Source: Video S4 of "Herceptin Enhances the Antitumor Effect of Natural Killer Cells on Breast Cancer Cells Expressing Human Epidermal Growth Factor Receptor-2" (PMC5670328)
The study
The authors expand NK cells from the blood of breast cancer patients for 15 days with IL-2 and IL-15, in flasks coated with Herceptin (an anti-HER2 antibody), control IgG1 or nothing, and test what the coating does to the cells, including their behaviour with SK-BR-3 breast cancer cells.

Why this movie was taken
It is the no-target control for the live co-culture movies. By its caption it shows Herceptin-treated NK cells cultured alone. Single grey transmitted-light view, 40x objective, 37°C, medium without IL-2, glass-bottom dish. In the co-cultures the cancer cells carry a green dye (carboxyfluorescein) and NK cells are unlabelled. A little green appears at the bottom edge of the last frame; the paper does not explain it, so the match of file to caption is not fully certain. The methods give one image every 30 s for up to 2 h; the real time covered by these 120 frames is not stated. No clock or scale bar is printed.

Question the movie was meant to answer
How do Herceptin-treated NK cells behave, in shape and movement, when no target cells are added?

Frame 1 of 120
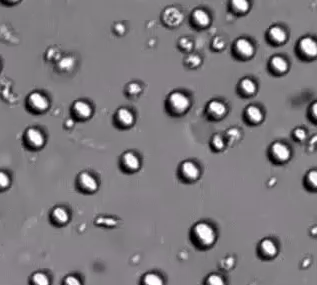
These cells should be natural killer (NK) lymphocytes expanded from patient blood with IL-2 and IL-15 on a Herceptin coating, now resting on glass without IL-2 or targets. An NK cell normally searches by polarising: actin pushes out a leading edge while myosin contracts the rear. If it meets an antibody-coated tumour cell, its CD16 receptor binds the antibody's Fc end, and the cell halts, spreads and turns its lytic granules toward the contact. Coated Herceptin can offer CD16 the same Fc, so pre-treatment may have engaged that receptor. With no tumour cells added, the movie asks what shape changes and crawling these cells show on their own.

At the start most cells are rounded and separate, with smooth, strongly refracting bodies that suggest intact membranes and little spreading on the glass. Few show a clear front or tail, so most look unpolarised, either resting or only recently settled; one frame cannot say whether they move. Their sizes vary, perhaps because some are activated blasts. Smaller, grainy, weakly refracting bodies, some paired with another, are probably dying cells and fragments, common after long expansion. One small elongated body could be a polarised cell or debris. Without labels, cell identity rests on the caption.

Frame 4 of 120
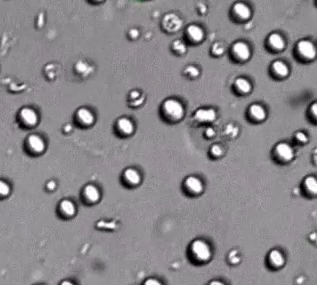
One cell has broken its round symmetry while most of its neighbours stay round. It first becomes lobed, then pushes a small process toward a thin, pale patch on the glass, and by now it is stretched lengthwise. The steps build on each other over about 1.5 minutes at the stated interval, which suits actin-driven protrusion with myosin squeezing the body, probably the start of polarisation. It has travelled little, so this is not yet clear crawling; early blebbing, or a response to the small body now beneath it, is also possible. The patch may be a flattened cell or remnant.

The round cells shift unevenly relative to one another, and two have drawn close together. Without visible fronts, that could be weak crawling or drift of loosely attached cells. One grainy pair has separated, so those bodies were not firmly joined.

A trace of possible dye signal at the field's edge keeps open whether labelled tumour cells are present.

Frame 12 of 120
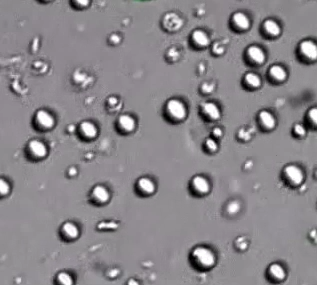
The cell that had stretched fails to settle on a front. Small lobes and spikes appear on one side and then another, smooth over, briefly return as a bump, and by now the body is compact again beside the pale patch. A polarised NK cell would hold one actin-rich edge and move behind it, so my earlier reading of early polarisation looks weaker. Short-lived ruffling or blebbing, with cortical myosin pulling the surface back in, fits better, though a stressed cell could do the same.

The other large cells stay mostly smooth and round, yet more than half shift by half a cell diameter or more relative to the glass, and 13 of 18 that I can follow go broadly the same way. A few hold position, including the large smooth cell next to the irregular one, so the field itself is not moving. Loosely held cells carried by weak flow or a slight tilt explain this best; the previously close pair below separates in the process. No lasting contact response is evident.

The dye signal at the upper edge strengthens for about a minute and a half as the field shifts, so a labelled cell or fragment probably lies just outside the view.

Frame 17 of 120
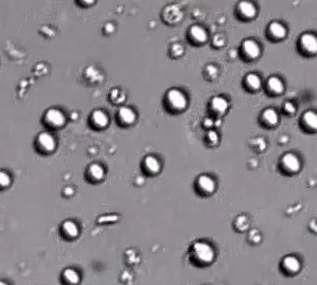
The cell beside the pale patch keeps remodelling its surface without committing to one front. It broadens, extends a short taper toward the small bodies beneath it, rounds up with a rough rim, and now narrows toward them again. This repeated return to one side makes contact or tethering to the cluster plausible, but the small bodies also shift, so it may simply be ruffling or blebbing while they bump into it.

Shape change is no longer confined to that cell. A lower neighbour briefly becomes pointed, then rounds up and ends about a cell diameter away; the largest cell gains a small projection that lasts several frames, perhaps a bleb or attached debris. Slow crawling now looks somewhat more likely for a few cells, though drift still suits the smooth ones.

Two pairs of round cells have come to touch and stay together, without visible flattening at the contact, so weak sticking is likelier than a synapse. The possible dye signal at the upper edge has left view, leaving the no-target identity unsettled.

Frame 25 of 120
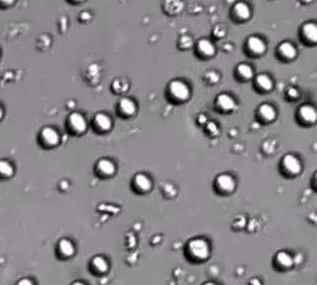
The cells make contacts and break them within a minute or two at the stated interval, which points to weak sticking without the firm arrest and spreading expected of a stable synapse. On the left, one round cell leaves its lower partner and moves beside the next pair, so four cells now lie in a loose row. On the right, several cells briefly join in a chain that soon loosens; its central pair, touching before, parts and touches again. These exchanges happen while the loose cells slide together: 15 of 19 that I can follow shift the same way across the glass and none the opposite way, at very different rates, while a few stay fixed. Drifting cells that overtake, bump and cling would therefore explain the partner swaps, though slow crawling could contribute.

The cell near the pale patch still sends out lobes on changing sides. After one more reach toward the small bodies it draws back, leaving a clear gap and a small bump on another flank. Firm tethering is now less likely, and cortical blebbing or ruffling more so. A lower cell also grows a brief point, then rounds up without keeping a front.

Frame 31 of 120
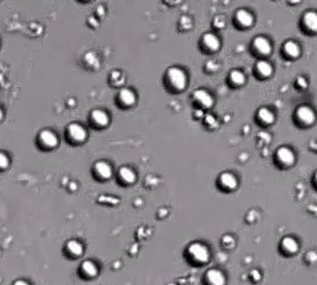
The irregular cell beside the pale patch shows its clearest sign yet of polarised movement, though the polarity is brief. The bump on its flank grows into a broad knob within one frame, the whole cell then stretches between that knob and the small-body cluster, and the knob is drawn back as the body shifts about a cell diameter away from it. Because the body moves opposite to the knob, the knob may have been a contracting rear rather than a leading edge, with myosin squeezing the body forward; a large bleb pulled back in is the alternative. The cell then rounds and lengthens again while touching the cluster for about 1.5 minutes at the stated interval. This reopens the tethering I had made less likely, but its cause and the cluster's identity are unknown.

The smooth cells keep swapping partners: on the right, one leaves its companion for a larger neighbour, and two left-hand cells gradually meet. Without visible fronts or flattened contacts, drift and weak sticking still suffice.

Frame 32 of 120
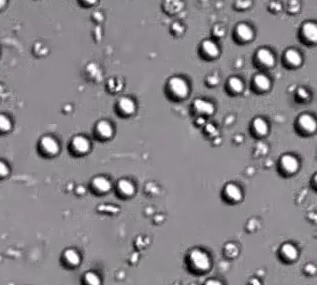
The irregular cell keeps its contact with the small-body cluster while its surface remodels again: the smooth, elongated body broadens and becomes two-lobed within one frame. Cell and cluster hold nearly the same relative position, which slightly favours sticking over repeated chance bumping. The new lobe probably reflects local actin pushing, or a bleb released by uneven cortical tension, and it sets no direction because the body has not moved off behind it. Another small body now sits at the cluster's far end, perhaps carried there by drift.

Most of the displacement since the last frame is shared by the whole field, so it is stage or image shift, not migration. What remains is small and uncoordinated: the lower-left pair separates, a right-hand cell closes in on its neighbour, and fragments rearrange faster than the large cells. The smooth cells stay round without flattened contacts, so weak sticking and drift still explain them better than crawling or synapse formation.

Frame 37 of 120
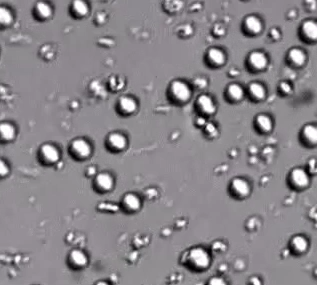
The largest cell now departs from its mostly smooth outline: a small point appears on one flank, persists, and becomes a broad, weakly refracting bulge within about a minute at the stated interval. A bleb, where pressure lifts membrane off a weakened actin cortex, probably fits best; a flat actin-rich protrusion or a small body stuck to the flank is also possible. The cell body has not moved off in that direction, so this is not yet crawling.

The irregular cell loses its two lobes, becomes compact, then lengthens slightly with a rougher rim, while keeping two small bodies close against it throughout. That strengthens the case for adhesion, though the third small body no longer stays with them and nothing shows killing.

The smooth cells still exchange neighbours. On the right, one leaves its upper companion and joins the cell beside it; on the left, the lower pair parts, with one member reaching a rod-shaped body. Grainy bodies nearby hold position, so this is not purely stage shift, but drift and weak sticking still suffice.

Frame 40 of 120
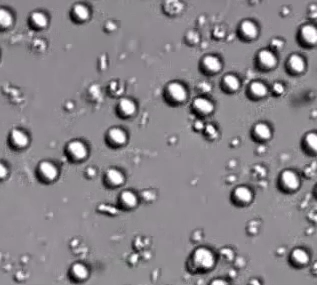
The largest cell keeps its bulge, which spreads from one flank around toward the underside as a broad, weakly refracting rim. In other cells a bleb swells quickly and its cortex then needs about 1-2 minutes to draw it back [PMC4632591]. This bulge is now about two and a half minutes old at the stated interval, only a little beyond that, so a slow bleb travelling around the cell and a broad actin-supported ruffle are both open. The cell has not clearly moved behind it, and a stuck body or damaged membrane also remains possible.

The irregular cell notches into two unequal lobes, then smooths into a broad body turned roughly crosswise to its earlier long axis. Its two small bodies stay attached through the change, so adhesion survives cortical remodelling, with no sign of killing.

Among the smooth cells, the touching right-hand pair parts and one member meets a smaller cell, after brief close contact with the neighbour above. A free rod nearby turns by about a right angle between frames, showing that passive tumbling operates here; drift therefore remains a good explanation for these exchanges. The lower-left cell, however, keeps its rod-shaped partner throughout, probably by weak sticking.

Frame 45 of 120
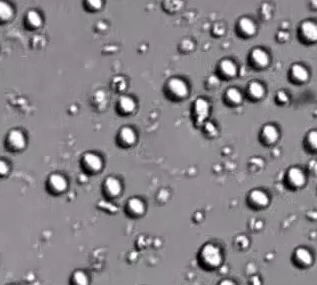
The irregular cell now stretches onto its attached small bodies, and the nearer of the two stops looking like a separate object. That body first dims and turns triangular while still beside the cell; the cell then lengthens toward it, and within one frame it becomes a bright stub inside the cell's own dark outline. The outer body keeps its shape and place. Actin-driven extension along the contact probably does this. The cell may be wrapping or taking up the body, fusing with it, or merely lying over it, and without a membrane or content marker these cannot be told apart. Killing is not evident.

The largest cell takes back its bulge within about a minute, becomes round but rough-surfaced, and ends slightly displaced away from that side. Loss of the bulge without a separate body leaving weakens my stuck-body and sustained-protrusion readings; a slow bleb or transient ruffle, recovered by the cortex, fits better.

Among the smooth cells, the lower-left cell leaves its rod while its upper neighbour narrows briefly and moves toward it. On the right, two cells touch and part, and one ends beside another neighbour. Weak, reversible contacts still explain this; slow crawling remains possible.

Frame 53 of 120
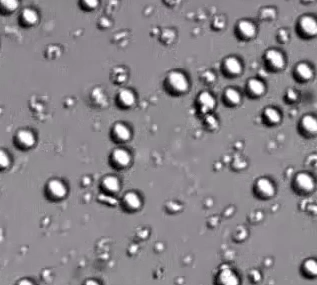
The largest cell travels farther than before, but in the direction in which the loose cells are drifting: it shifts a little over one cell diameter in about four minutes at the stated interval, while most loose neighbours go about a quarter of that or less and a small grainy neighbour stays nearly in place. Drift gives the direction; the extra distance could come from crawling, or from a looser hold on the glass. Its outline is rough, with a small knob on the side it is leaving, but much of this time its far side lies outside the view, so no front can be judged and active migration is unproved.

Several cells I had treated as smooth now become briefly pointed or notched, including the far-left cell and one beside the rod, then round up. Transient cortical activity is therefore more widespread than I described. Another left-hand cell crosses a gap to join its neighbours, also roughly along the drift.

The irregular cell rounds off against the outer small body, stretches and broadens again, still attached. The nearer body does not reappear as a separate object; a bright stub inside the cell's edge marks about where it was. Wrapping, uptake or simple overlap all remain possible.

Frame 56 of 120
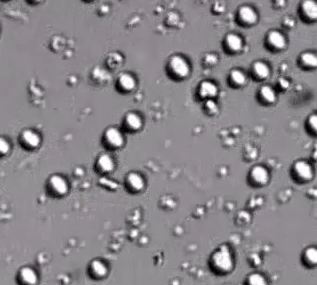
The irregular cell pulls itself in against the one body still clearly outside it. Stretched and notched at first, it becomes compact and broad within about 1.5 minutes at the stated interval, indented where it meets that outer body. The bright stub that had marked the nearer body is drawn into the rounded outline and can no longer be picked out. Cortical myosin probably retracts the extension while adhesion holds. The nearer body may now be inside the cell, beneath it, or fused with it; folded membrane could hide it equally well, and killing is not evident.

The largest cell does not continue its earlier travel: relative to its grainy neighbour it edges sideways by about a quarter diameter, then halts. Its small knob becomes a broader taper. One possible rear that neither retracts nor moves the body gives no support for migration, and slow blebbing or ruffling stays open.

Most displacement is shared field shift. Beyond that, the left-hand row bends as its upper cells rearrange, and a right-hand cell meets a small dense body. A lower-right cell lengthens briefly, then rounds up. Loose, reversible sticking still suffices.

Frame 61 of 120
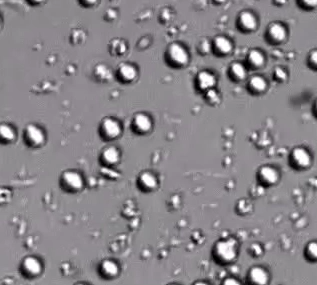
The largest cell explores its surroundings without settling on a front. Its taper fades while the body broadens toward its grainy neighbour, closes the gap and touches it for about a minute at the stated interval, then draws back into a rounder, rough-rimmed shape. Actin-driven ruffling or blebbing, recovered by cortical myosin, fits this best. Since the taper gave way to bulging on another flank, I no longer favour reading it as a migrating rear. The cell neither stays nor spreads on the neighbour, so the contact does not look like a stable synapse.

The irregular cell swings around the outer body, which stays fixed to the glass: the cell shifts to one side, then back, while the body moves by no more than about a tenth of a cell diameter. A pivoting contact on a stuck body explains this. A folded lobe appears at the junction, smooths within one frame, then returns. The body that used to lie between them is not seen outside the cell, even when the cell swings aside, so merely lying over it on the glass becomes less likely.

Smooth cells still exchange partners: the top two of the left row part, while a right-hand cell leaves its small dense companion and joins the pair above. Fragments rearrange faster still, so drift and weak sticking remain sufficient.

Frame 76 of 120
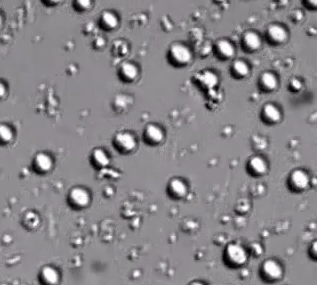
The irregular cell gains a new partner and stretches in two directions without leaving its anchor. A small body comes in from the side, slides beneath the outer body over about two minutes at the stated interval and stays there, so the cluster is now a chain that grows by capture; its surface is evidently sticky. The cell lengthens toward it, ruffles, and briefly draws into a taper running almost continuously into the cluster, while over the last few minutes a pointed, uneven lobe builds on the opposite side. Uneven actin protrusion and myosin contraction around an adhesive contact would explain this; blebbing or early breakdown could also roughen the outline. Killing is not evident.

Most loose cells, 13 of 16 followed, move more than half a diameter, nearly all the same way relative to fixed cells. The right-hand cell that leaves its group of three and travels more than a diameter belongs to this drift. It becomes broad and angular as it meets a grainy cluster, then smooth once they separate, so its cortex is active even if drift carries it.

The largest cell again touches its grainy neighbour, loosens and returns, ending smoother; repeated return without spreading suits reversible adhesion. In the left row, the lowest cell leaves the rod for about two minutes and regains it.

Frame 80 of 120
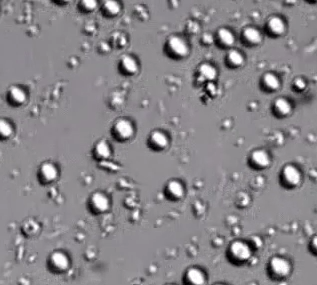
The irregular cell takes back the pointed lobe it had built opposite its attached bodies: the lobe shortens within a frame and is gone over about a minute at the stated interval, leaving a rounder body with a smoother far side. Cortical myosin probably drove this recovery, as the cortex rebuilt beneath the membrane. Controlled retraction makes the early breakdown I raised less likely, though it does not exclude stress. A small lobe remains beside the junction, and the outer chain stays attached but distinct, so the adhesion holds; what became of the body lost from view earlier is still open.

Two cells in the left row touch and then part, while at the top another pair meets. Several left-hand round cells shift the same way by unequal amounts, one by about a cell diameter, without lasting fronts; drift with weak sticking explains this best. The lowest row cell keeps its rod, which looks straight throughout. The largest cell remains against its grainy neighbour without spreading.

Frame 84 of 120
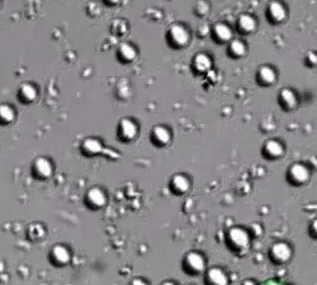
A dye signal now enters at the lower edge, close to unlabelled cells, which fits a carboxyfluorescein-labelled tumour cell better than an NK cell. It arrives as the field shifts to expose more of that edge, so it probably lay just outside and did not migrate in. This weakens the no-target reading, though so little is visible that a labelled fragment is possible, and no engagement can be judged.

The irregular cell stays two-lobed for about 1.5 minutes at the stated interval, then draws the lobe beside the junction into a nearly round body within one frame. Cortical contraction probably does this; the chain stays attached and distinct, so the adhesion outlasts the reshaping.

The lowest cell of the left row keeps its rod as the contact pivots from side-on to end-on, and ends slightly stretched along it. Pivoting without release suggests a small, fairly firm adhesion, stronger than I credited. The cell above briefly nears its right-hand neighbour, parts and lengthens, while a right-hand pair separates: still reversible contacts.

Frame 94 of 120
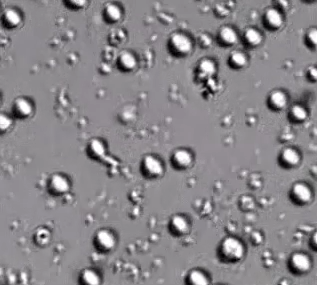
Most of the smooth cells keep travelling as loosely held passengers, somewhat faster than before. Seven or more across the field shift in roughly the same direction by unequal amounts, up to nearly two cell diameters, while the irregular cell's anchor, several grainy bodies and a few round cells stay fixed. Shared drift, from fluid flow or a slight tilt, with different grip on the glass explains this better than directed migration. The two cells above the rod-bearing cell touch and part as they go; the upper one becomes angular, then rough-surfaced, so its cortex is active even if drift carries it. On the right, another pair meets without flattening.

The rod-bearing cell keeps its end-on contact, and cell and rod turn together slightly, supporting firm adhesion. A small body sticks near the rod's free end, so the rod itself is probably sticky.

The irregular cell regrows its lobe at the junction and again stretches onto its still distinct outer cluster. The largest cell ruffles along one rim and leaves its grainy neighbour. The dye signal stays at the lower edge for about three minutes, then leaves as the field shifts, so its target identity remains untested.

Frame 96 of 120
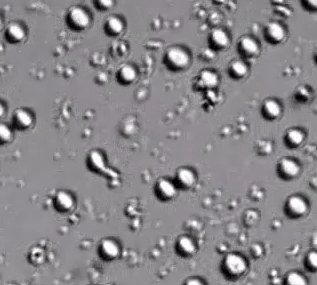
The irregular cell moves its bulging to a new flank while held at one point. Within one frame its broad contact with the cluster draws in to a neck as a rough lobe swells beside it, and the body then rounds with the lobe still out. The cluster barely moves, so the anchor holds; local actin pushing or blebbing probably makes the lobe. Neither uptake nor killing is evident.

The rod-bearing cell lengthens into a pear shape whose taper runs smoothly into the rod. This suggests that the cortex is being pulled, or is pushing, along a firm adhesion, beyond the simple pivoting seen before.

Of the two round cells nearby, the left one becomes oval, then shifts about half a diameter to touch its partner without flattening. Active crawling may help, but on the right one of a pair moves away while a grainy body travels further, so drift and weak sticking still act.

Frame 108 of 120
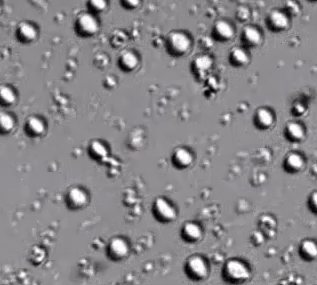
The irregular cell draws away from its anchored cluster and leaves a thin strand between them. Its broad junction narrows to a neck as the body lengthens and shifts away, becoming a teardrop over about two minutes at the stated interval, then the cell returns to a rough, lobed shape with a short, broad contact. The cluster barely moves and the strand holds, so a small adhesion probably bears the load while actin and myosin stretch and recover the body. The withdrawal also uncovers the place where the nearer small body once sat: no body lies there now, only the strand. It was therefore taken into or onto the cell, broke up, or slipped away unseen, and is not simply hidden beneath it. The outer cluster stays distinct.

One of the two central round cells parts from its partner, turns angular, then lengthens and ends more than a cell diameter from its start, close to a lower neighbour. I had leaned on drift for such cells; this lasting elongation makes polarised crawling more likely here, although several others drift the same way by smaller amounts.

The rod-bearing cell partly withdraws its taper and rounds up while still attached, then lengthens again, so that stretching was reversible.

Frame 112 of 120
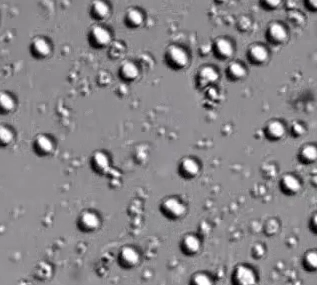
The elongated central cell turns back without holding a direction. It draws away from the lower neighbour it had approached, shifts about half a diameter toward its former partner relative to the anchored bodies, and becomes broad and two-lobed. Several round cells to either side move the opposite way over the same two minutes at the stated interval, so simple drift explains this cell less well. Weak crawling with unstable polarity, actin pushing first on one side and then another, fits better, though uneven flow remains possible.

The irregular cell smooths, then puts out a distinct lobe beside its junction; the lobe merges into a broad, notched body that stays against its cluster. Cortical remodelling continues around the anchor, with no sign of killing. The rod-bearing cell also keeps its narrow attachment.

Other contacts stay reversible: two touching cells at the upper right part, and a small dense body moves along with the general drift until it lies beside a round cell, without visible flattening.

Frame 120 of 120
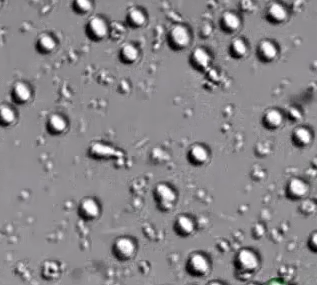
The rod-bearing cell polarises more strongly than at any earlier time: over about four minutes at the stated interval its oval body lengthens and narrows into a near-cylinder that swings around and tapers smoothly into the rod. The rod shifts little, so actin and myosin probably stretch the cell along a firm adhesion. The far end barely advances, so this is not yet crawling away.

The irregular cell's lobed junction lengthens into a beaded neck, then its body smooths and rounds, leaving a thin strand to the still distinct outer cluster. This repeats the earlier strand and again shows tethering to that cluster. The central cell elongates crosswise to its earlier axis, pinches into two lobes, then broadens, travelling little; its polarity remains unstable.

Most round cells still drift and make brief contacts. The dye signal reappears at the lower edge as the field shifts, at nearly the same place on the glass as about 18 minutes earlier, beside a lobed cell. A stationary labelled cell or fragment just outside the view fits this, so target-free conditions stay unconfirmed. The movie shows active cortices and variable adhesion, but no clear sustained migration or killing.

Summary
NK cells search by coupling actin protrusion to myosin contraction, and they stop and spread when receptors such as CD16 engage a target. Here most cells, presumed NK cells from the caption, stay round and weakly attached. Throughout frames 1 to 120, about an hour if the interval was 30 s, they drift the same way across the glass at roughly a cell diameter per ten minutes, with random back-and-forth on top, while a few round cells never leave their place. They touch and part without flattening. A minority have active cortices. One irregular cell lobes from frame 4 (1.5 min), holds two small bodies by frame 37 (18 min), and at frames 42–56 (20–27 min) the nearer one disappears into its outline; the outer stays fixed to the glass and tethers the cell, which later stretches to a thin strand (frames 103–106 and 119–120). The largest cell bulges and retracts, and shifts about one diameter by frame 53 (26 min), along the general drift. Another cell keeps hold of a rod-shaped body from about frame 73 (36 min) and is drawn into a near-cylinder by frame 120. A central cell elongates and turns back (frames 105–112). Cortical contraction probably reverses most of these changes. I saw no clear killing.

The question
Partly. Most cells remain round and move mainly by shared drift: all 36 loose cells followed shift to the same side, while anchored cells stay put. A few ruffle, bleb or elongate, with unstable polarity (frames 31, 105–112), and the strongest stretching occurs along attachments to small bodies (frames 84–120). None shows clear sustained migration. In the three co-culture movies of the study, including the one with Herceptin-treated cells, many unlabelled cells are long and worm-like from the first frame, a shape rare here. In earlier work freely migrating IL-2-activated NK cells were elongated and irregular and resting ones round [PMC3945532], though activated cells still spent about 71% of the time nearly arrested [PMC4170134]. So the round cells here could be less activated, poorly attached or simply untriggered. Three limits remain: unlabelled cells cannot be confirmed as NK cells, Herceptin's effect cannot be judged without IgG1 and uncoated cells filmed alone, and drift hides slow crawling. Dye signals at two separate edges (upper, frames 9–12; lower, frames 84–90 and 120) suggest labelled tumour cells or fragments just outside the view, so this may not be a target-free culture.

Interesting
First, the irregular cell's nearer small body vanishes into it (frames 42–56), and no body is left in its place when the cell swings away (frames 103–106). The cell may have engulfed or fused with it; loss by break-up is the alternative. I am confident that it disappears, not of how. Label membranes of both and use annexin V and a pH-sensitive dye.

Second, small grainy bodies increase about threefold, mostly by frame 65, then level off, while the cells' edges do not get sharper, which argues against a simple focus change. Cells may be dying or shedding vesicles without IL-2, or suspended debris may be settling; the levelling off favours settling slightly. Compare cultures with and without IL-2, using a death dye and washed cells.

Third, grip on the glass differs sharply between neighbours: some drift several diameters while others of the same round shape stay fixed all hour, and one central cell drifts and then stops (from about frame 96). Integrin state or stickiness of the glass could set this. I am confident of the difference, not its cause. Track cells on integrin-ligand-coated and plain glass, without flow, with an integrin-activation marker.

